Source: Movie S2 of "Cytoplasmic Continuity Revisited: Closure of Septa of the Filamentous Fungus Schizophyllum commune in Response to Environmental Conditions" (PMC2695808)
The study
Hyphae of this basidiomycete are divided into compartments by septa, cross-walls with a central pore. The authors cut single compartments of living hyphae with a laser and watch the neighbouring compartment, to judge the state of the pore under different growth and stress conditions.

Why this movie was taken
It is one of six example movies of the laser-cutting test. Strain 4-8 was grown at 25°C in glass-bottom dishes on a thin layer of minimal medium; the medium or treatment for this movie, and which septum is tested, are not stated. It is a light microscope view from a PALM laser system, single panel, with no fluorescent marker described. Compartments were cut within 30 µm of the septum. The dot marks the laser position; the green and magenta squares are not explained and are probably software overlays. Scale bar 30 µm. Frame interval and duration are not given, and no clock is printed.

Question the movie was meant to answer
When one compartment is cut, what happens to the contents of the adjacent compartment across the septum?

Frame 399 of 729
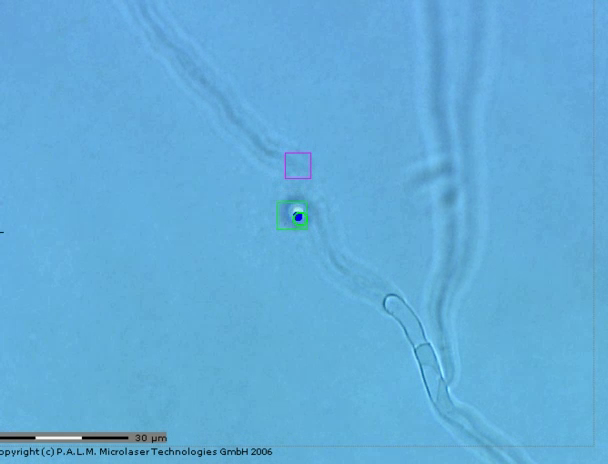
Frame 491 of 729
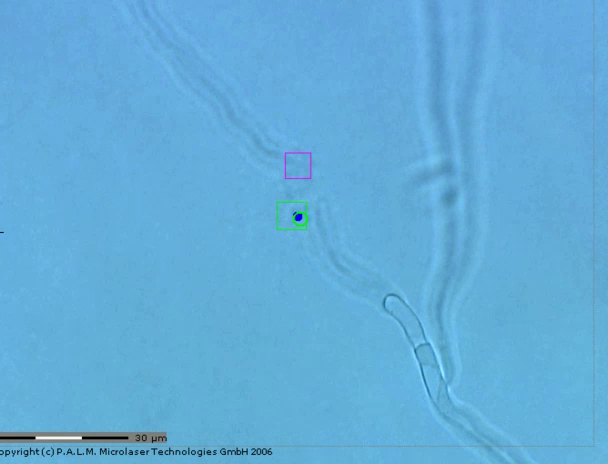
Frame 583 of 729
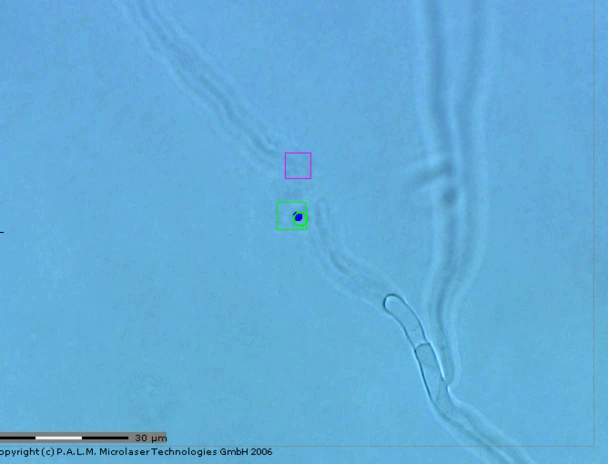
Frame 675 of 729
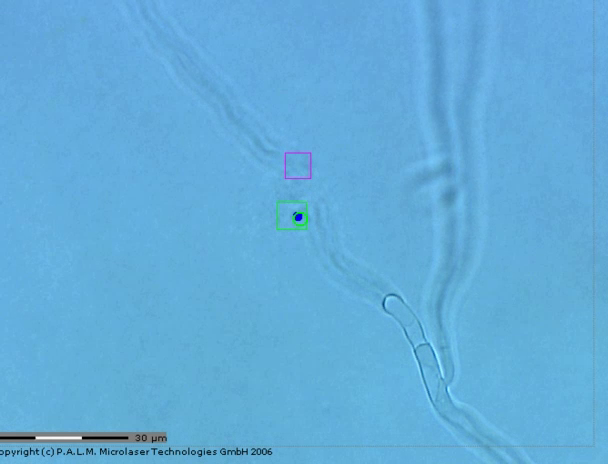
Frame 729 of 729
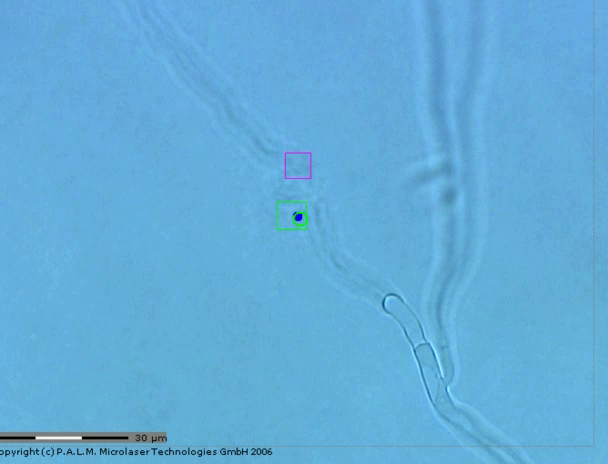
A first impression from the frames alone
Long after the cut, a rounded boundary detaches from the septum and creeps toward the wound. Seen in the full-size frames used for the notes: the boundary lies about 2.3 µm from the cross-wall near frame 491, 3.7 at 583, 5.1 at 675 and 5.6 at 729. It slows at the end and stays convex toward the septum. A two-hundred-frame delay is odd for simple pressure release. Inference: the residue may be a gelled or resealed protoplast mass retracting from the cross-wall, as in plasmolysis. A resealed remnant would mean that part of the wounded compartment survived as a membrane-bound body. The alternative is clear fluid entering through the pore.

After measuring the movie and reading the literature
Leftover cell contents slide toward the wound
In one movie of a cut fungal thread, the leftover contents of the cut compartment slowly slid away from the cross-wall toward the wound and left a clear gap; what drove this was not tested.

Tests that would settle the mechanism are missing: no membrane dye, no viability stain, no fluid tracer and no time per frame. What follows is one boundary in one movie.

The authors list this movie as a closed septum: nothing spills from the neighbour. The first reader noticed that, late on, a rounded edge leaves the septum inside the cut compartment. It is real. On a registered kymograph it is a clean line, 2.3 µm from the septum at frame 491, 3.8 at 583, 5.2 at 675 and 5.6 at 729 (scale). The septum holds its position and the line is several times deeper than the background. Its face is convex toward the septum.

The timing needs correcting. The material ahead of the edge moves earlier. In frames 380-430 all six measured segments of the cut compartment drift toward the wound, and a faint internal line is on the move from about 350-380. The edge at 450 is the rear of that drift coming away from the septum. Onset falls as the laser bubble disappears, so the bubble may have held the contents. Movie S3 speaks against this as a rule, because a similar line moves there with the bubble still present.

What kind of motion is it? Between 441 and 625 the spacing of the one measurable pair of lines grew from 12 to about 16 px, so the residue was not shrinking as a plasmolysing protoplast should. After about 570, however, the material just ahead slowed or stopped while the edge continued. Discharge followed by late compaction fits both, but this is inference. A resealed, living remnant is neither shown nor excluded.

A leak of clear fluid through the plug is also possible. The septum bulges toward the cut side and stays so, and part of the neighbour moved toward the septum around 380-470. That movement then stopped or reversed, another neighbour segment had moved before the event, and focus changed near 491.

Of five other movies, only S3 shows a comparable line, and its septum is open. There the delay and block motion do not repeat. S5 has none, S4 is faint at most, S1 cannot be tested and S6 is too coarse.

The paper does not describe the event in its text or Figures 1 and 2. The nearest opened paper, PMC5656841, shows bleeding of a ruptured cell against a plugged, bent septum. What remains new is a slow late phase, of modest interest.

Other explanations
1. Slow leak of clear fluid through an imperfect plug, pushed by the turgid neighbour (about 20%; could also drive the best reading). For: the gap opens at the septum; the septum bulges to the cut side from 237 and holds; the neighbour segment at 84-105 px moved toward the septum at 0.06-0.08 px/frame in 380-470. Against: that movement was +0.04 to 0.00 after 470 while the boundary went on; a neighbour segment (100-130 px) already moved toward the septum in 241-295 at 0.10, before the event; focus step near 491; in S3 the neighbour's vacuole face recedes while the line moves.
2. Shrinking or compacting residue, including a resealed protoplast (about 20%; a membrane-bound survivor about 7%). For: convex smooth outline; late slowing ahead of a still moving boundary. Against: line spacing grew from 12 to 16 px over 441-575; no osmoticum known; no membrane evidence.
3. Vacuole growing at the septum (under 5%). Against: the clear side is concave at the boundary.
4. Focus, drift or wall movement (under 2%): checks.
5. Shrinking bubble pulling the contents (about 5% as sole cause). Against: bubble gone by about 409, most travel later.

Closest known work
Nearest opened: PMC5656841 (Zymoseptoria tritici, passages by search words). Same: cytoplasm bleeds out of a laser-ruptured cell while the pore is plugged and the septum bends under pressure; membrane 'balloons' form at the pore. Differs: ascomycete with Woronin bodies, fluorescence; no late sliding residue in the passages read. Left as new: a slow late phase in which the residue leaves the septum, in 1 Schizophyllum movie with a partial match in S3.
PMC2695808 (source, opened in full): spilling at the cut; no late phase.
PMC5519613 (Aspergillus niger, passages): cytoplasm loss after laser dissection measured from vacuole movement; concerns the intact neighbour.
PMC10999429 (Phycomyces, passages): protoplasts released through laser incisions, but plasmolysed beforehand.
PMC10023807, PMC5745230, PMC2694278: search listing only, not opened.

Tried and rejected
Drift, focus and wall movement as the cause. Onset at 450: rejected, material ahead moves from about 350-380. Whole column as one rigid block to the end: dropped, the material ahead slows after about 570. Single exponential slow-down: no plateau, uneven speed. Bubble as a general explanation of delay: weakened by S3. Pre-cut null for the velocity search: some segments returned -0.14 to +0.14 px/frame, mostly with small score gains but one larger (0.17 to 0.39), so near-wound speeds are unreliable. Neighbour volume loss as proof of leak: inconclusive. S1 kymograph: unusable.

